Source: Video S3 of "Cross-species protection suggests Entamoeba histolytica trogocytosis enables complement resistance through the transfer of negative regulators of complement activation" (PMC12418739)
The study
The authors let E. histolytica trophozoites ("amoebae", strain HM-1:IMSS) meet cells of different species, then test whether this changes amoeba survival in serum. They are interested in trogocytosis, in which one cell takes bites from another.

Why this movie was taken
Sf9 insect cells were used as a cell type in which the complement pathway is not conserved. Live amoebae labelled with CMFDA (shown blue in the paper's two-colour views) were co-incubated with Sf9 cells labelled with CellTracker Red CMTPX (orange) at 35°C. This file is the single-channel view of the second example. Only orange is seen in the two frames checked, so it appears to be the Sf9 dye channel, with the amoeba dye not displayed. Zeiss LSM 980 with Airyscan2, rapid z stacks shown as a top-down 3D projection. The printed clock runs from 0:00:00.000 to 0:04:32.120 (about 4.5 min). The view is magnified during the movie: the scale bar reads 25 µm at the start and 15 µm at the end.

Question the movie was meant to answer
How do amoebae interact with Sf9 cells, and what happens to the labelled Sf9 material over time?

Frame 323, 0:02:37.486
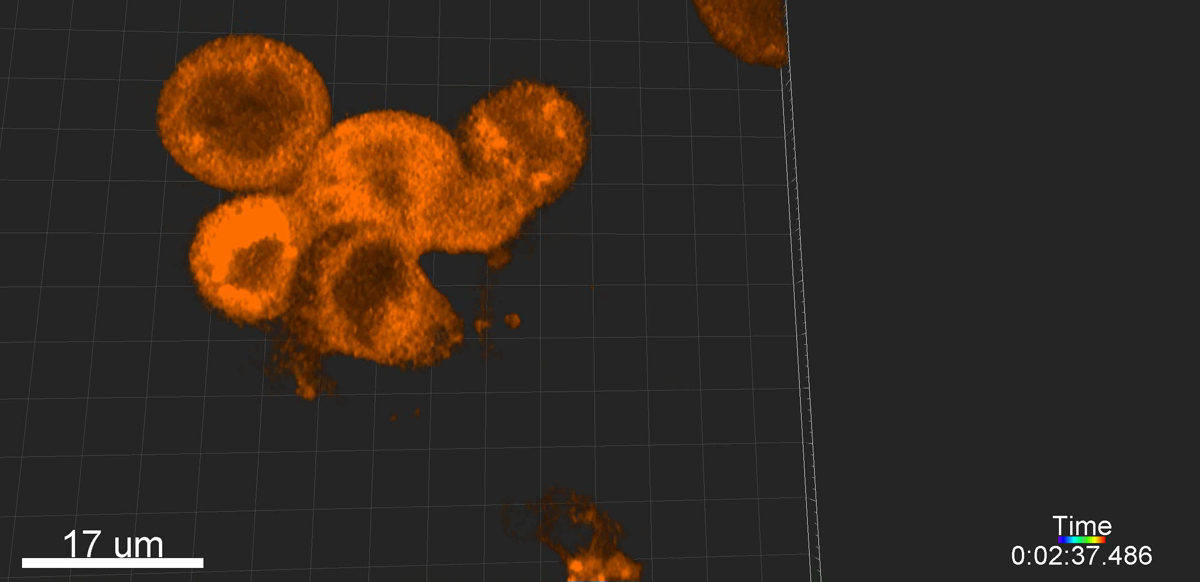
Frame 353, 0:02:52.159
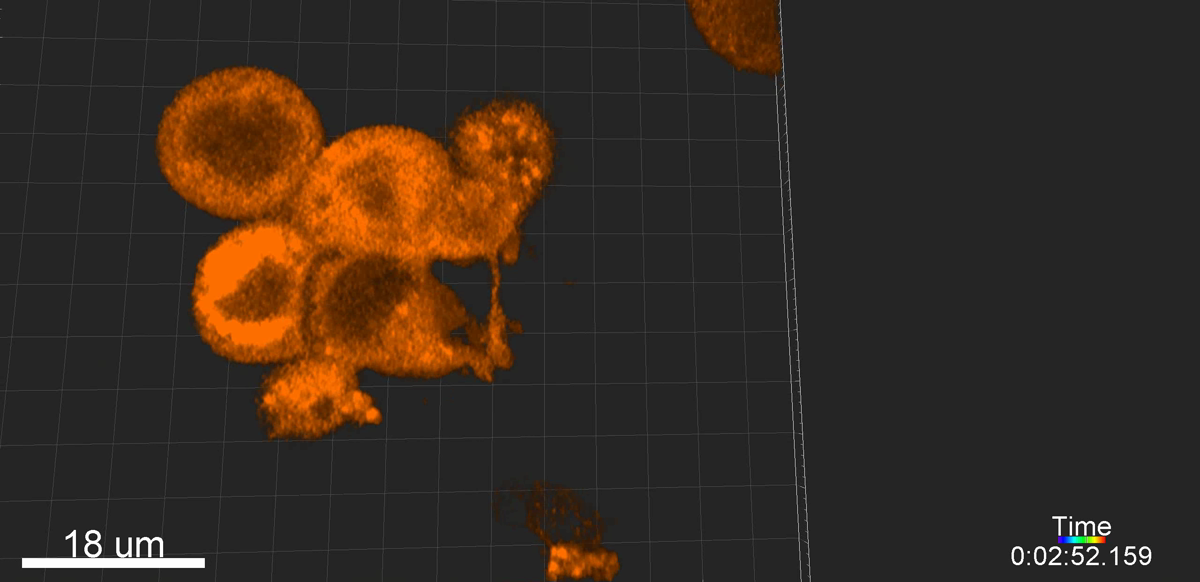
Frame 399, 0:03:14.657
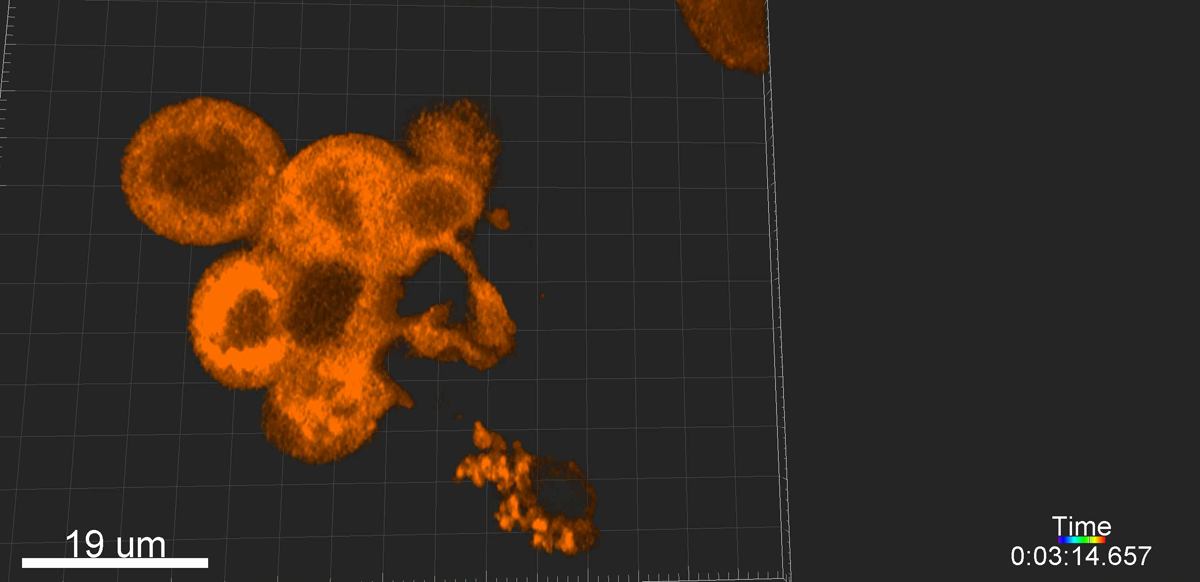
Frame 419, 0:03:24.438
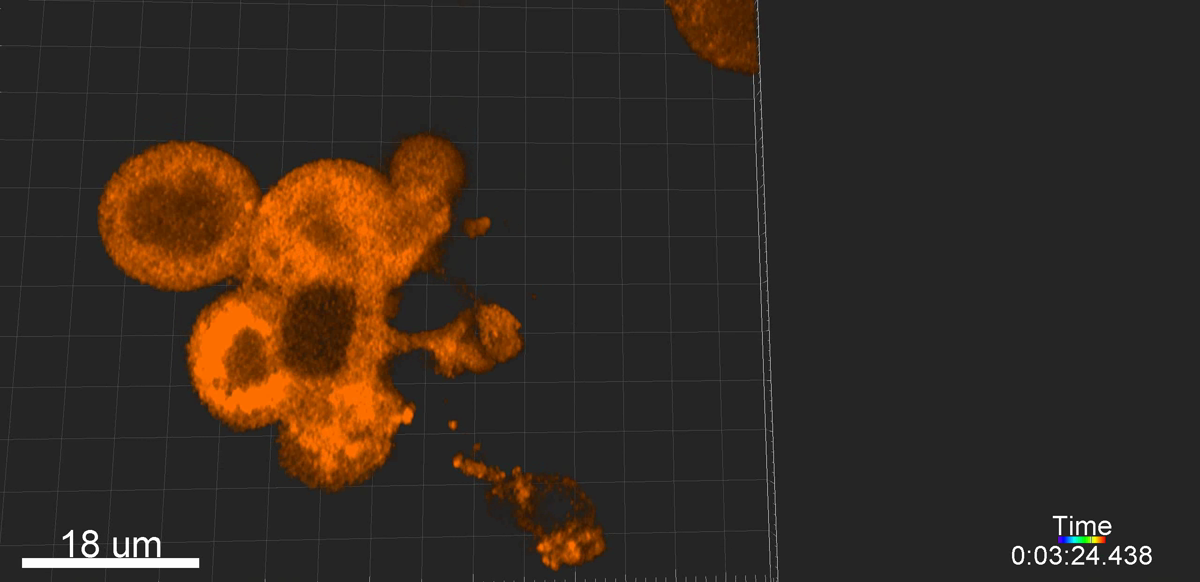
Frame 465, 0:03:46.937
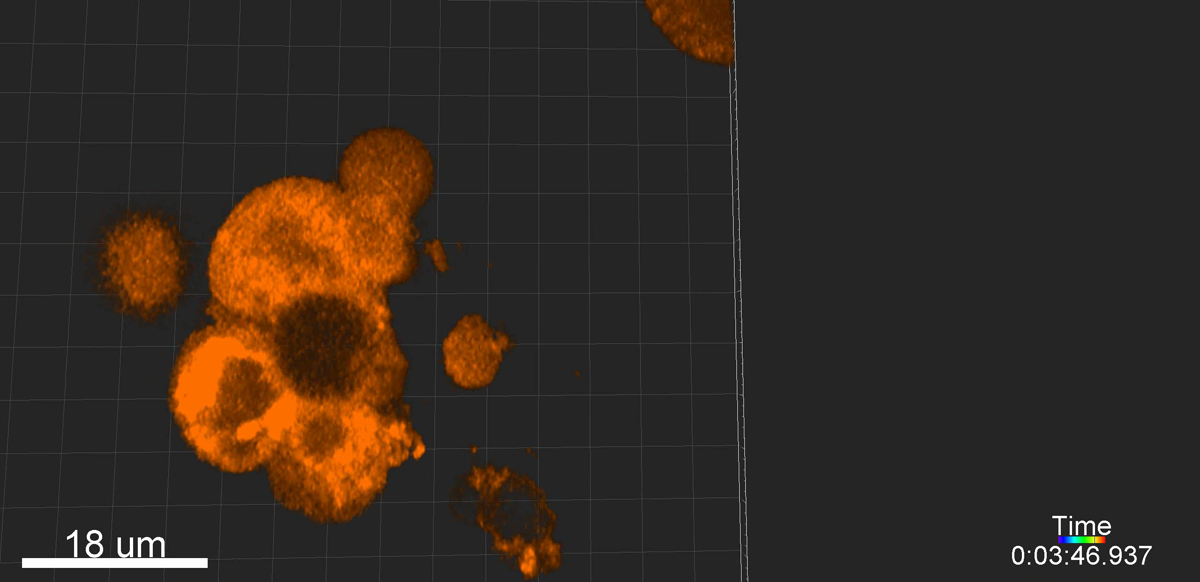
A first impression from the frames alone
The fed-on donor's dark centre enlarges and darkens until it dominates the visible cell. Frames: the dark centre stays near 7 µm until about 2:37, reaches nearly 10 µm by 3:47 and about 11 µm by 4:20. It becomes darker and more sharply edged than the probable nuclei of its neighbours, and little labelled cytoplasm remains visible around it. The notes report no CMFDA signal in it. Inference: a nucleus may be swelling in a cell that is losing cytoplasm or taking in water or calcium through a bite wound; a growing vacuole is the other main possibility. Enlargement begins before the club separates, so earlier, incomplete bites could already be damaging. Sf9 cells are usually cultured cooler than 35°C, so heat stress could contribute. The cluster also tilts, and the granular neighbour's dark centre widens too, so depth may explain part of it.

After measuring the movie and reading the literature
Bitten cell's dark centre appears to grow
In one insect cell being bitten by an amoeba, the dark disc inside it appears to widen from about 7.4 to 10.5 µm and to lose over half its dye signal, but the cell cluster tilts through the imaged slab during the same minutes, so the recording cannot tell true swelling from a changing slice through an ordinary nucleus.

The test this claim needs, the volume of the dark centre in the raw z stacks, cannot be run on these files, and there is no independent repeat: Video S2 is this same recording and Video S1 shows no dark centre. Everything below concerns one donor cell.

An amoeba pulls on a cluster of insect cells, and the cell it works on has a round, dim centre, probably its nucleus. After correction for zoom, that centre widens from about 7.45 µm (frames 285-322) to 8.8 (400-435) and 10.4 at the end, slightly less than the 11 µm claimed and with two brief reversals. Its dye signal stays near 80 until frame 400, then falls to 36, below all neighbouring dark centres. Amoeba dye does not fill it. The observation stands.

The cause is less clear, because the record has two phases. Up to frame 436, three of three neighbours with a measurable dark centre, two of them touching the donor, did not track its growth. Zoom, bleaching or a uniform focus shift therefore cannot explain this phase. But the cluster was tilting: the cell below the donor was entering view while the upper-right cell closed to a dome, and a tilt can spare cells near its axis. After frame 436 the upper-left cell leaves the slab, and two of two dark centres still measurable widen, the left one from 5.4 to 7.2 µm and the lower one from 4.3 to 7.0. In that phase the donor is no longer special in widening.

The paper displays limited stacks in Blend mode, so cell interiors probably show where the slab face cuts them (inference). A sphere of constant 5.25 µm radius, cut 3 µm nearer its equator, gives the whole size change, and the final size is only about 13% above an unbitten neighbour's. Against slicing stand the first-phase neighbours, widening without darkening at frames 323-399, and the very low final signal. Brightness is a weak witness: other rims rose by 30-40 units earlier, and a bitten cell in Video S1 swings between about 100 and 176.

The source text, Fig. 5 and legends do not describe the feature. Papers I read say that amoebae nibble host cells until they die and that nuclei respond to macromolecular balance, so swelling is plausible, but I found no report of it in a nibbled cell.

Verdict: observation confirmed; cause undecided. A changing slice is most likely, about 50%; real swelling or dye loss about 30%.

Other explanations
1. Real nuclear swelling and/or dye loss in a leaking bitten cell, about 30%. For: up to frame 436 the growth, and the darkening from about 81 to 62, are specific to the donor against 3 of 3 neighbours; the final signal is below all neighbours; the amoeba-side shell falls from 176 to 101 while upper and left shells go 203 to 190 and 185 to 177. Against: about half of the diameter gain and most of the shell drop come after 400-436, when cells visibly leave, enter or open; the shell changes shape as it dims; the upper and left shells had themselves risen by 30-40 units at frames 323-400, so shells are not stable references; a bitten cell in Video S1 rises and falls between about 100 and 176. n = 1 donor.
2. Rounding-up or rotation of an elongated nucleus as the tether is released, about 12%. For: aspect ratio 1.25 to 1.07. Against: the disc was similarly round earlier (171-259) at only about 7 µm; widening starts before release.
3. Vacuole, gap or unlabelled object, about 6%. For: very low signal; a small dark vacuole appears in the left cell. Against: continuous tracking from the earlier dark centre; no CMFDA; not fully background.
4. Heat stress at 35°C, about 2%. Unbitten neighbours did not widen up to frame 436.
Zoom, bleaching and splicing are excluded as main causes.

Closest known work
Nearest opened:
- PMC5772035 (passages): amoebae ingest fragments until the host cell dies. Same donor damage; no nuclear swelling in the passages returned.
- PMC9410708 (passages): the nucleus as an osmometer in fission yeast; crowding agents injected into cytoplasm shrink nuclei. A possible mechanism, but no biting.
- PMC8616307 (review, passages): trogocytosis from the amoeba's side; nothing on donor nuclei in the passages returned.
- PMC12418739 (source, passages): same movie; feature not reported.
Abstract only: PMC5574710 (continued ingestion and killing).
Not readable: PMC4006097, tried for Ralston 2014, which may describe donor damage.
Left as new, if real: rapid enlargement and dimming of the donor's nucleus during biting, in one cell.

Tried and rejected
- Zoom: rejected after scale correction.
- Uniform focus shift or bleaching up to frame 436: rejected, 3 of 3 neighbours did not track the donor.
- Amoeba dye filling the disc: rejected with Video S2.
- My first reading that the left neighbour widened throughout: narrowed; it is flat at about 5.4 µm from 350 to 465 and widens only afterwards. I lowered the slicing explanation from 60% to 50% for this reason.
- Rim brightness as proof of leakage: rejected, because other rims rose by 30-40 units earlier and the rim changes shape.
- Brightness of the bitten cell in Video S1 as a replicate of dye loss: rejected, it moves both ways.

